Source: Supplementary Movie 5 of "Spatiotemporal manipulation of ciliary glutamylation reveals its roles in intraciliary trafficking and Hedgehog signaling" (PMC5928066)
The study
The authors build a chemically inducible system that brings a tubulin-modifying enzyme to the axoneme, the microtubule core of the primary cilium, in cultured mouse NIH3T3 fibroblasts. The axonemal anchor is a truncated microtubule-associated protein, MAP4m.

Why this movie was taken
It is a test of the anchor alone, under conditions used to induce cilia. NIH3T3 cells stably expressing CFP-FRB-MAP4m (cyan-blue) were put in serum-free medium; no enzyme recruitment is described for this movie. Two example cells are shown side by side, chosen by their state at the beginning of starvation: left, no visible axoneme; right, a short axoneme. The fluorescence marks where the MAP4m fusion is, in the cell body as well as in any axoneme. Live fluorescence z-stacks (0.5 µm steps; by the general methods, deconvolved and shown as maximum projections) were taken every 10 min for 4 h; the printed clock runs from 0 to 240 min. Scale bar 10 µm.

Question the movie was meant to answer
How are the MAP4m signal and the labelled axoneme distributed over time during serum starvation, in cells with these two starting states?

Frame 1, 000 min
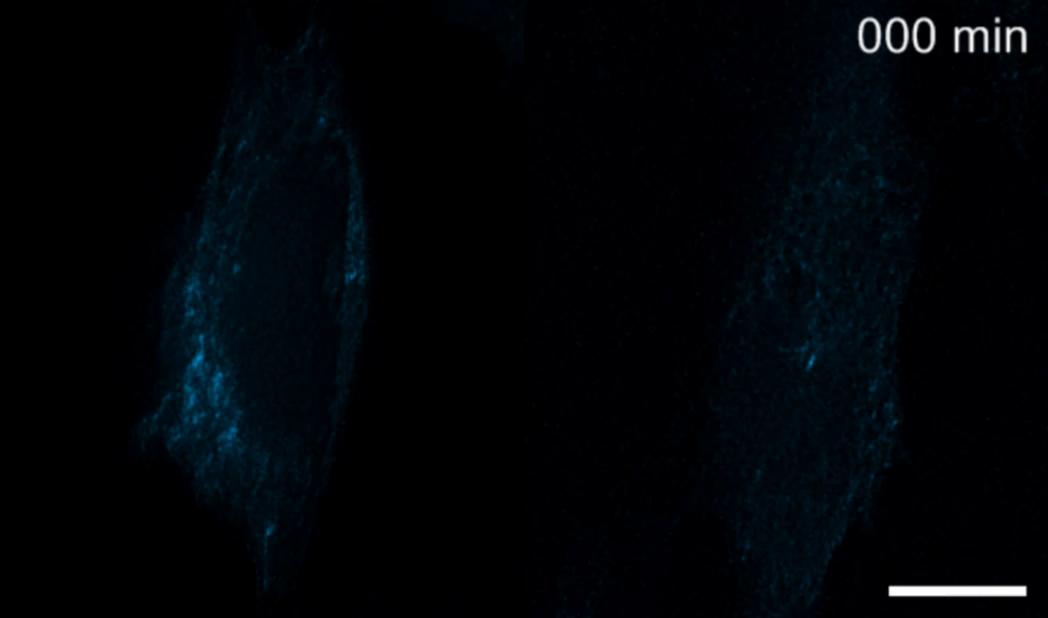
These fibroblasts are being pushed toward quiescence. Without serum growth signals, NIH3T3 cells leave the cell cycle, and the mother centriole, freed from spindle duty, can dock at a membrane as a basal body and template an axoneme: nine doublet microtubules, extended by tubulin that intraflagellar transport helps deliver to the tip. The resulting primary cilium serves as a signalling antenna. MAP4m, truncated from a microtubule-binding protein, reports where the anchor sits, so cytoplasmic and axonemal microtubules can compete for a shared pool. The test is how that pool is divided as cilia form or lengthen, and whether cells carrying the anchor can still build them.

At the start, the left cell holds MAP4m in its cytoplasm, as a fibrous, patchy network around a dark oval that is probably the nucleus. The signal is densest in a cluster on one side of that oval, perhaps where microtubules crowd near the centrosome, though nothing here marks the centrosome; no distinct axoneme stands out. The right cell has a dimmer, finer network and one bright rod, about 1.3 µm long in projection, consistent with the short axoneme it was chosen for. Its ciliary program has therefore already begun, while much of its MAP4m remains cytoplasmic.

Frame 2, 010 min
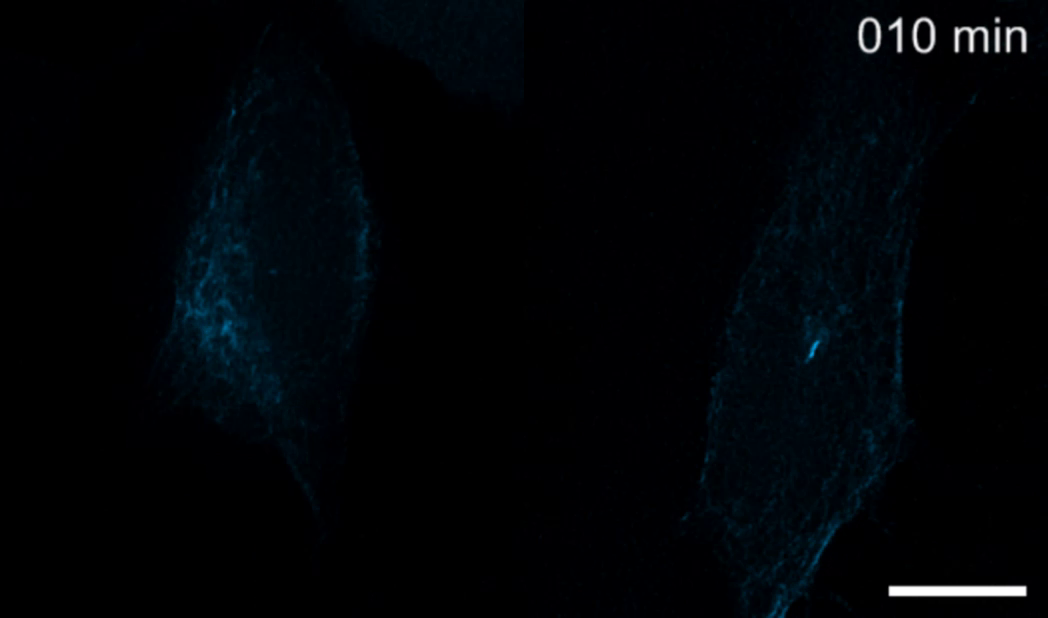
Both fibroblasts are still remodelling their cytoplasmic microtubules, and only the right one has an axoneme to bind the anchor. In the left cell, the side protrusion has pulled in, the tapering tail has shifted, and the dense MAP4m patch beside the presumed nucleus has loosened into curved fibres. Microtubules turn over and are carried along by cell movement within minutes, so the anchor is probably following a network in motion. A faint speck over the nuclear region is too weak to call a nascent axoneme.

In the right cell, the rod keeps its orientation but is brighter and longer, at about 1.8 µm, while MAP4m also outlines the cell margins more clearly. The axoneme may be gaining anchor, since its stable doublets offer long-lived binding sites, or adding tubulin at its tip. A flatter tilt or better focus would look the same, so one step of about half a micrometre does not yet establish growth.

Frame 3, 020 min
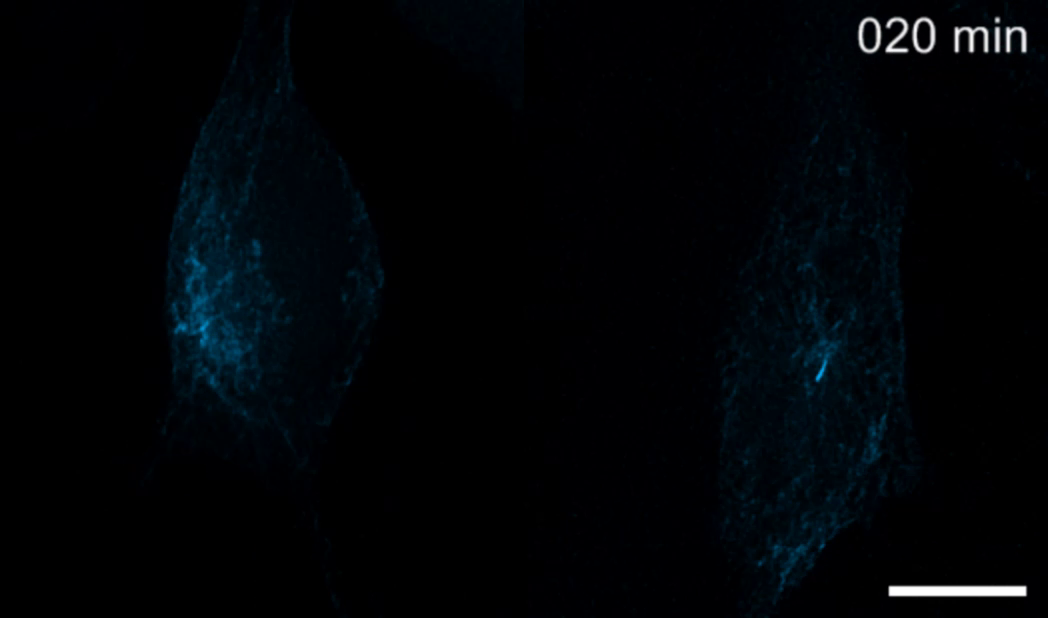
The left fibroblast is becoming more spindle-shaped, and its microtubules are being rearranged along with it. One end has drawn out into a narrow process with MAP4m-bearing fibres running along its length, while the dense patch beside the presumed nucleus is compact and bright again. The loosening I noted at 10 min was therefore probably fluctuation in a moving network rather than a lasting dispersal. The speck over the nuclear region has not developed into a rod, so this cell still shows no axoneme.

In the right cell, the axoneme has moved slightly but remains about 2 µm long, so neither growth nor continued anchor gain is established. MAP4m now also marks fibres fanning out from one end of the rod. That end probably lies near the basal body, where the centrosome can organise cytoplasmic microtubules, and the bare end would then be the tip. The margins are fainter, but redistribution cannot be separated from shape or focus changes.

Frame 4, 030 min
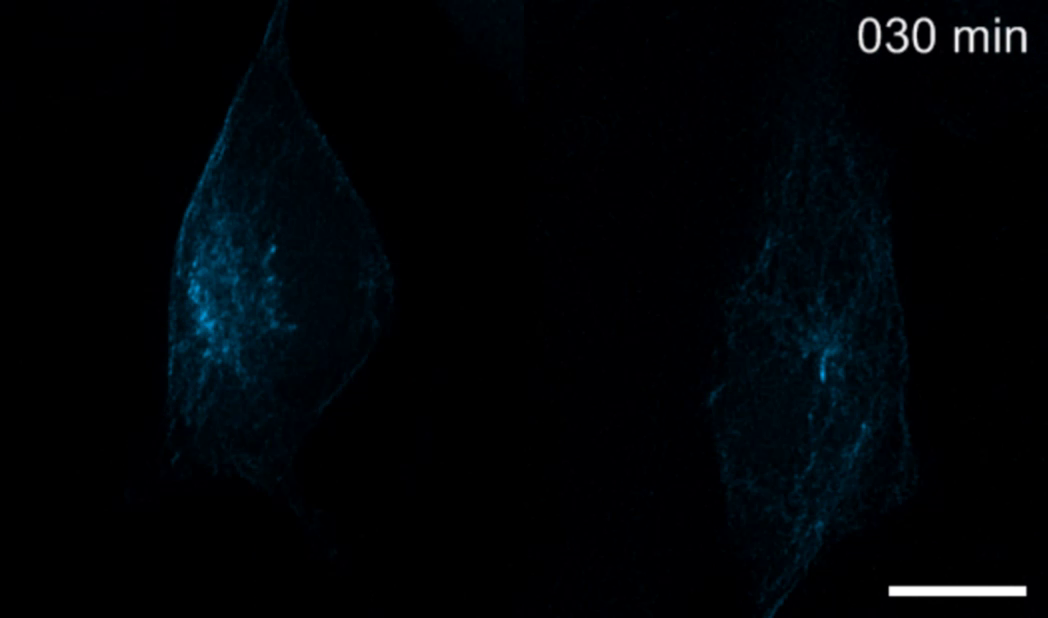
The left fibroblast is tapering further, and its microtubules are being drawn along its new edges. One end has narrowed to a point, and MAP4m now traces smooth fibres along both converging sides, as expected if microtubules align with the long axis of a narrowing process. The dense perinuclear cluster persists. Beside it, short MAP4m-bearing segments line the border of the presumed nucleus, including a brighter streak of about 1 µm near the earlier speck. It could be an axoneme starting, but similar fragments lie alongside, so a bent cytoplasmic microtubule or small bundle is just as likely.

In the right cell, cytoplasmic microtubules now form a clearer aster around one end of the axoneme, strengthening the guess that the basal body lies there. Longer fibres also run toward the cell's tapered end. The axoneme has turned slightly and is still roughly 2–2.5 µm long, so growth remains unproven. Its MAP4m coexists with a well-labelled cytoplasmic network, with no sign that the axoneme is draining that pool.

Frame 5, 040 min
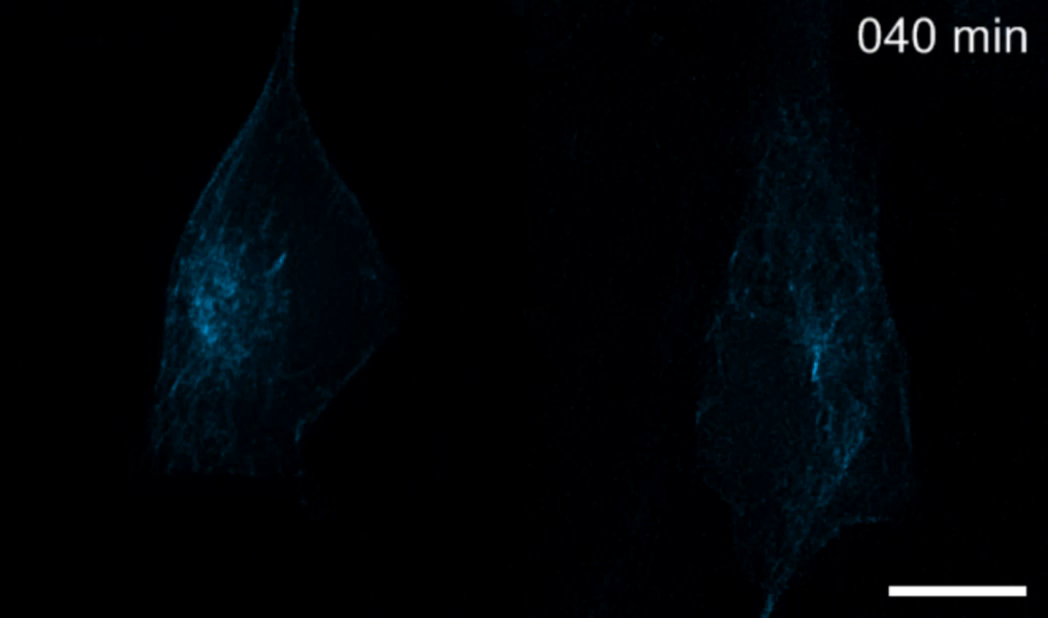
The left fibroblast may now be assembling an axoneme. The streak beside its presumed nucleus has become a straighter, continuous rod of about 1.5–2 µm, while the fragments next to it have faded into the network. A structure that persists and sharpens as its neighbours turn over looks more like a stable axoneme than a passing microtubule, so I now favour that over the even odds I gave at 30 min. A small bundle remains possible, and the apparent lengthening could reflect tilt or added anchor as well as tubulin assembly. If it is an axoneme, its basal body should lie at one end, several micrometres from the dense MAP4m cluster, which would weaken my guess that the cluster marks the centrosome.

The right cell's axoneme remains about 2–2.5 µm long, with the aster still at the same end. Both cells keep substantial cytoplasmic MAP4m, so any axonemal loading has not visibly depleted that pool.

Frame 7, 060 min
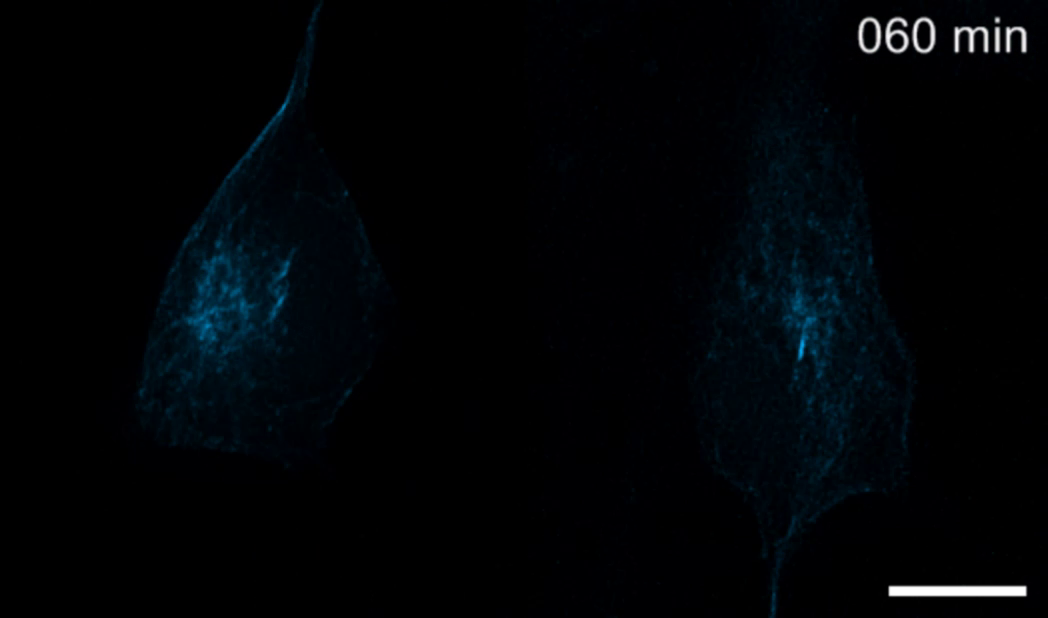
The right fibroblast may now be lengthening its axoneme. The rod looks longer than at 40 min, going from about 2.4 to about 2.7 µm, while its base stays at the aster. That fits tubulin being added at the distal tip, although a cilium tilting flatter or gaining anchor along a dim stretch could look the same. The long MAP4m-bearing fibres toward the tapered end have become finer and more broken, probably through microtubule turnover; the cytoplasm stays labelled, so this need not mean anchor is moving into the axoneme.

In the left cell, the candidate axoneme persists but its outline is confused by neighbours. It blurs into a spot with a curved tail at 50 min, then is a straight segment again, roughly 2–2.5 µm long, in the same place and only slightly turned. A second bright segment now lies behind it along the presumed nuclear border, so the two read as a kinked chain of more than 5 µm. One axoneme would hardly grow that fast or in pieces; the upper segment is more likely the young axoneme and the lower one a cytoplasmic bundle.

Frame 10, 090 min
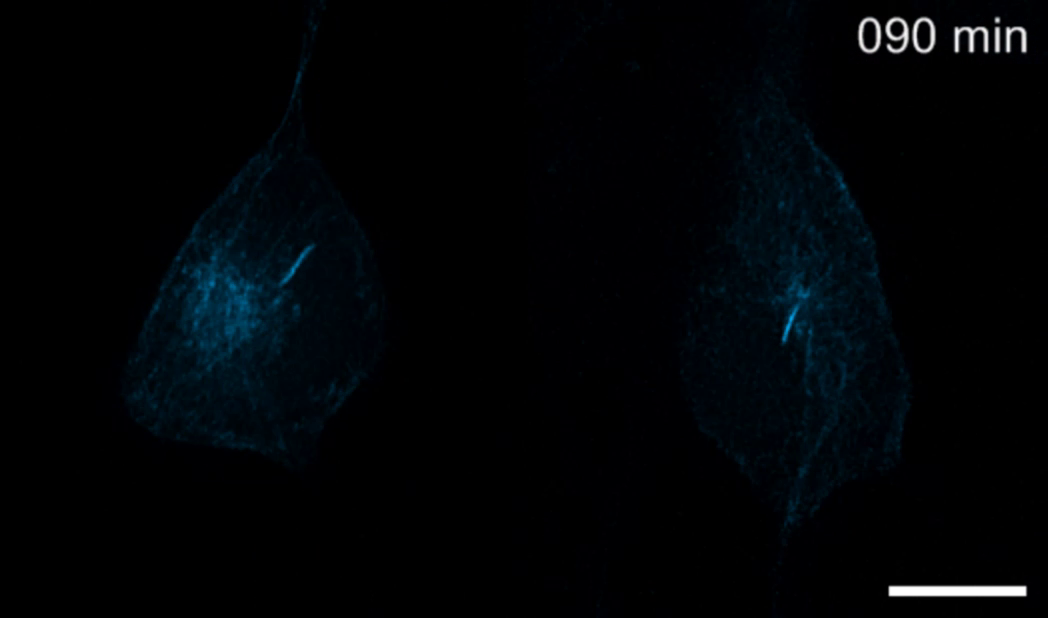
The left fibroblast now very probably has an axoneme. The upper part of the kinked chain is straight at 70 and 80 min and is now one smooth, bright rod of about 3.5 µm, reaching out over the presumed nucleus, while the lower fragments faded. That outcome fits a young axoneme with short-lived bundles alongside it. From about 2 µm at 40 min, the rod has gained roughly 1.5 µm in 50 min. Its base is likely the end facing the dense cluster, though no aster marks it. Anchor binding an existing axoneme or flattening of its tilt may explain the quick emergence as well as tubulin addition, so when assembly began stays uncertain.

The right cell's axoneme is about 3 µm, or nearer 4 µm if the dim stretch within the aster belongs to it, which supports slow lengthening. Its aster has become fainter, but MAP4m still labels cytoplasmic fibres in both cells. The anchor is thus compatible with a persisting and probably growing axoneme, though transfer from cytoplasm to axoneme is not shown.

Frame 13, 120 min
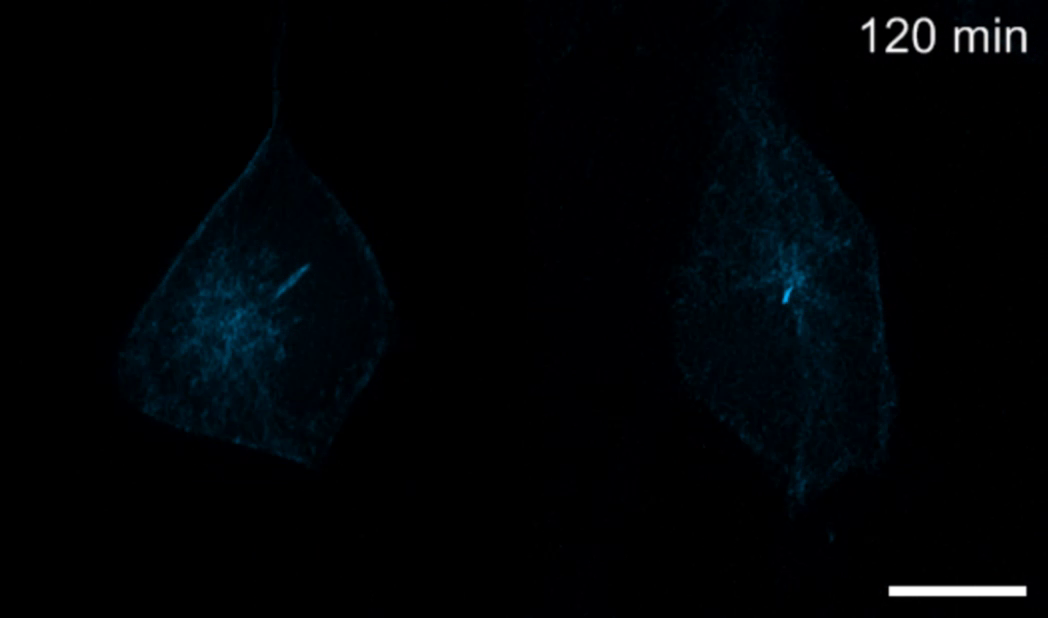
The right fibroblast's cilium has probably tipped toward the viewing axis rather than disassembled. Its MAP4m rod is longest at 100 min, about 3.4 µm, then drops to about 2 µm at 110 min and 1.4 µm now, with the free end moving back toward the aster while the base stays in it. The remaining stub is compact and at least as bright as the longer rod, as expected for a rod seen nearly end-on in projection. Resorption from the tip is possible, but it would be unexpected while serum is still absent, and a loss near 0.1 µm per minute is several times faster than the gradual resorption of 0.02–0.03 µm per minute followed live in kidney cells after serum return (PMC6699714). The lengthening I inferred at 60 and 90 min may also have been partly tilt. The aster around the base is distinct again, so its fading was not lasting.

The left cell's axoneme persists as one straight rod of about 3.5 µm. It thins and dims to roughly half its brightness at 110 min and recovers by 120 min, turning only slightly, which strengthens its identification but shows no further growth. Its MAP4m cluster has loosened into a roughly radial network centred a few micrometres from the rod's base, perhaps around a microtubule-organising region. Both cells retain cytoplasmic anchor.

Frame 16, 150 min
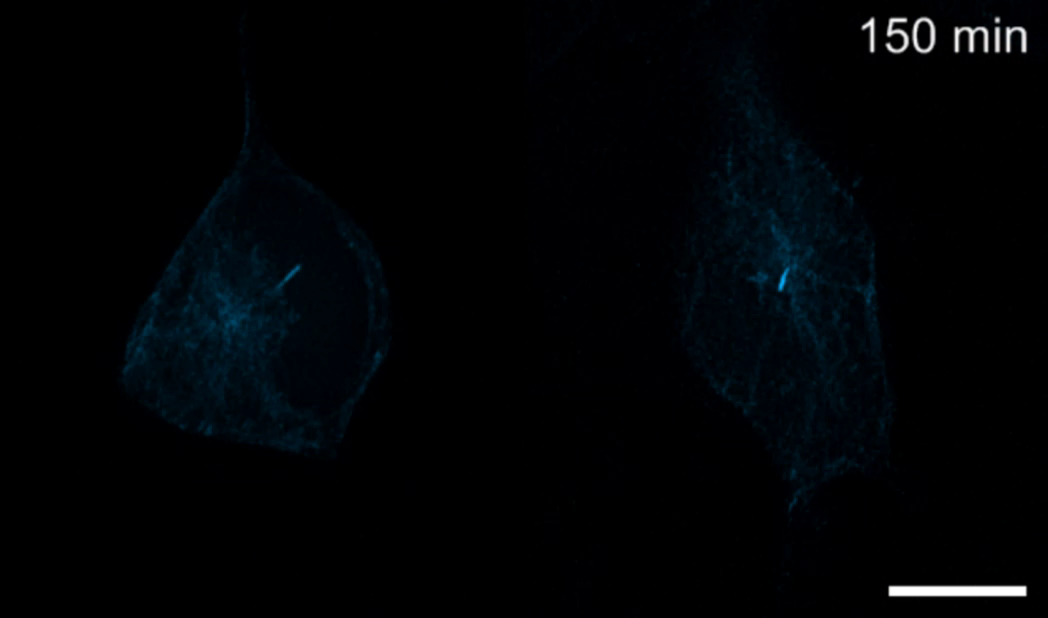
Neither axoneme shows sustained growth over this half hour, while cytoplasmic microtubules keep reorganising around them. The right cell's rod varies between about 1.4 and 1.8 µm, ending at the longer value with its base still in the aster. Progressive resorption should have continued, so this modestly favours tilt. MAP4m now resolves longer fibres radiating from that aster.

The left cell's axoneme falls from about 3.5 to 2.5 µm in projection. It appears hooked near its presumed base at 130 min, dims beside parallel strands at 140 min, then stands out as a straight rod at the same place and angle. A passing dimming of a structure that keeps its orientation fits tilt or focus better than loss, though real shortening, or neighbouring bundles having added to its earlier apparent length, is possible. Its MAP4m network has sharpened into an aster centred nearly 4 µm from the rod's base, yet the rod's long axis points to within about 1 µm of that centre. A dim or hidden proximal stretch could bridge the gap, but with no label there the basal body stays unlocated and a bundle is not excluded. MAP4m-bearing fibres also curve around the presumed nucleus, and both cytoplasmic pools persist.

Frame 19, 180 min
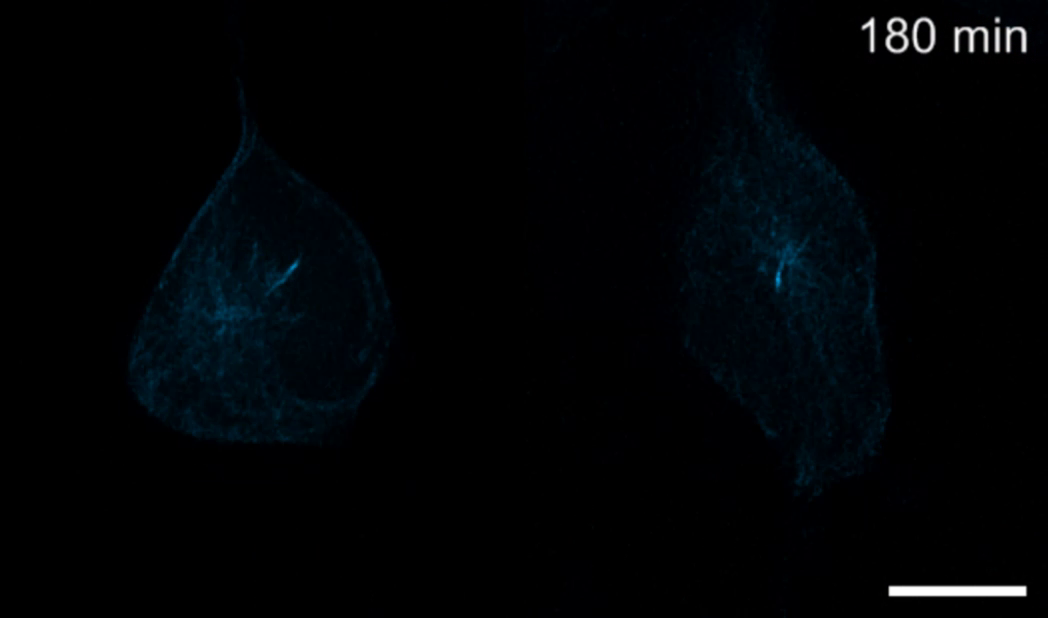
Both axonemes persist, and the left cell's candidate again behaves like a stable structure among faster-changing microtubules. Its MAP4m rod is dim and partly split at 160 min, then recovers to about 3.5 µm by 170 min and holds that length at 180 min. Lasting resorption is therefore unlikely to explain the shortening at 150 min. The recovered length lies mostly at the end facing the aster while the free end barely moves, so tilt, anchor filling a dim proximal stretch, or an adjoining microtubule bundle explains it better than tip growth. A small side branch there favours some bundle contribution.

The right cell's axoneme stays near 2 µm with its base in the aster, which argues further against progressive disassembly but shows no clear elongation. A few aster fibres near its base have brightened, while longer ones have faded into a finer network. MAP4m also strengthens along the neck of the left cell's process as its opposite corner rounds off. Cytoplasmic anchor remains abundant in both cells.

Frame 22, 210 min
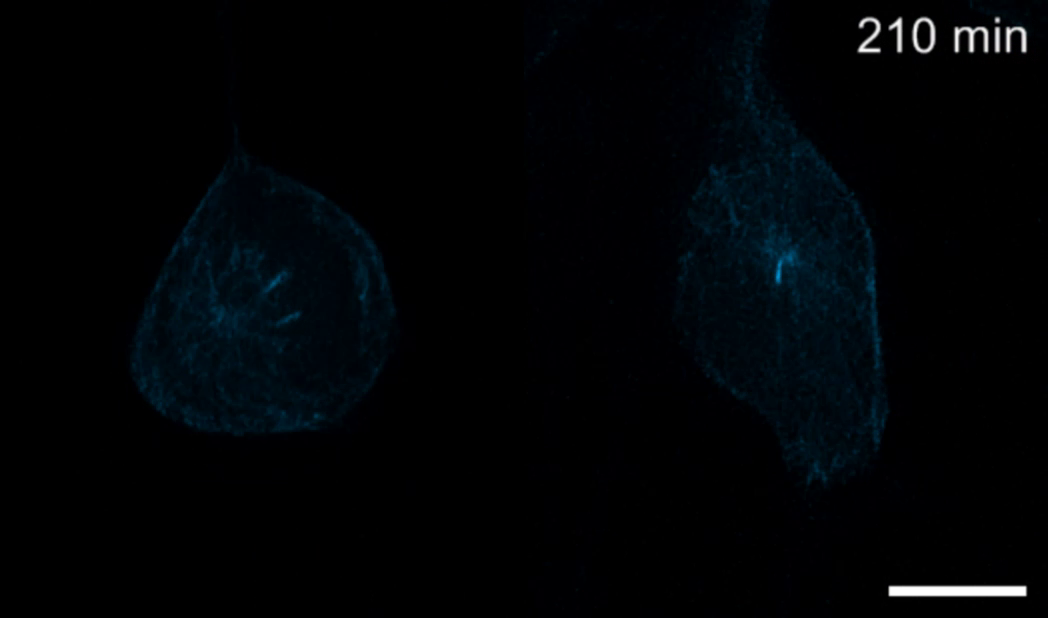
The left fibroblast now has two MAP4m-bearing rods beside its presumed nucleus. The second brightens from a faint spot at 190 min into a rod of nearly 2 µm at 210 min. Similar spots marked the same place at 140, 160 and 170 min, so the rod may be a small structure tipping into view as well as newly added microtubule. A fibroblast normally builds one primary cilium, so this second rod is more likely a short cytoplasmic bundle; full-length MAP4 is known to stabilise cytoplasmic microtubules (PMC4617596), and MAP4m may do the same.

The original rod is brightest at 190 min, turns ragged and fades to less than half that at 200 min, and is about 2.3 µm now, down from over 3 µm. It dipped in the same way at 140 min and recovered, and it still keeps its place and angle, so tilt or focus fits better than turnover and it remains the likelier axoneme. Neither rod's base reaches the aster, whose fibres have thinned as the cell rounds.

The right cell's axoneme stays near 2 µm, rooted in its aster, and remains the secure example. Both cells keep cytoplasmic MAP4m.

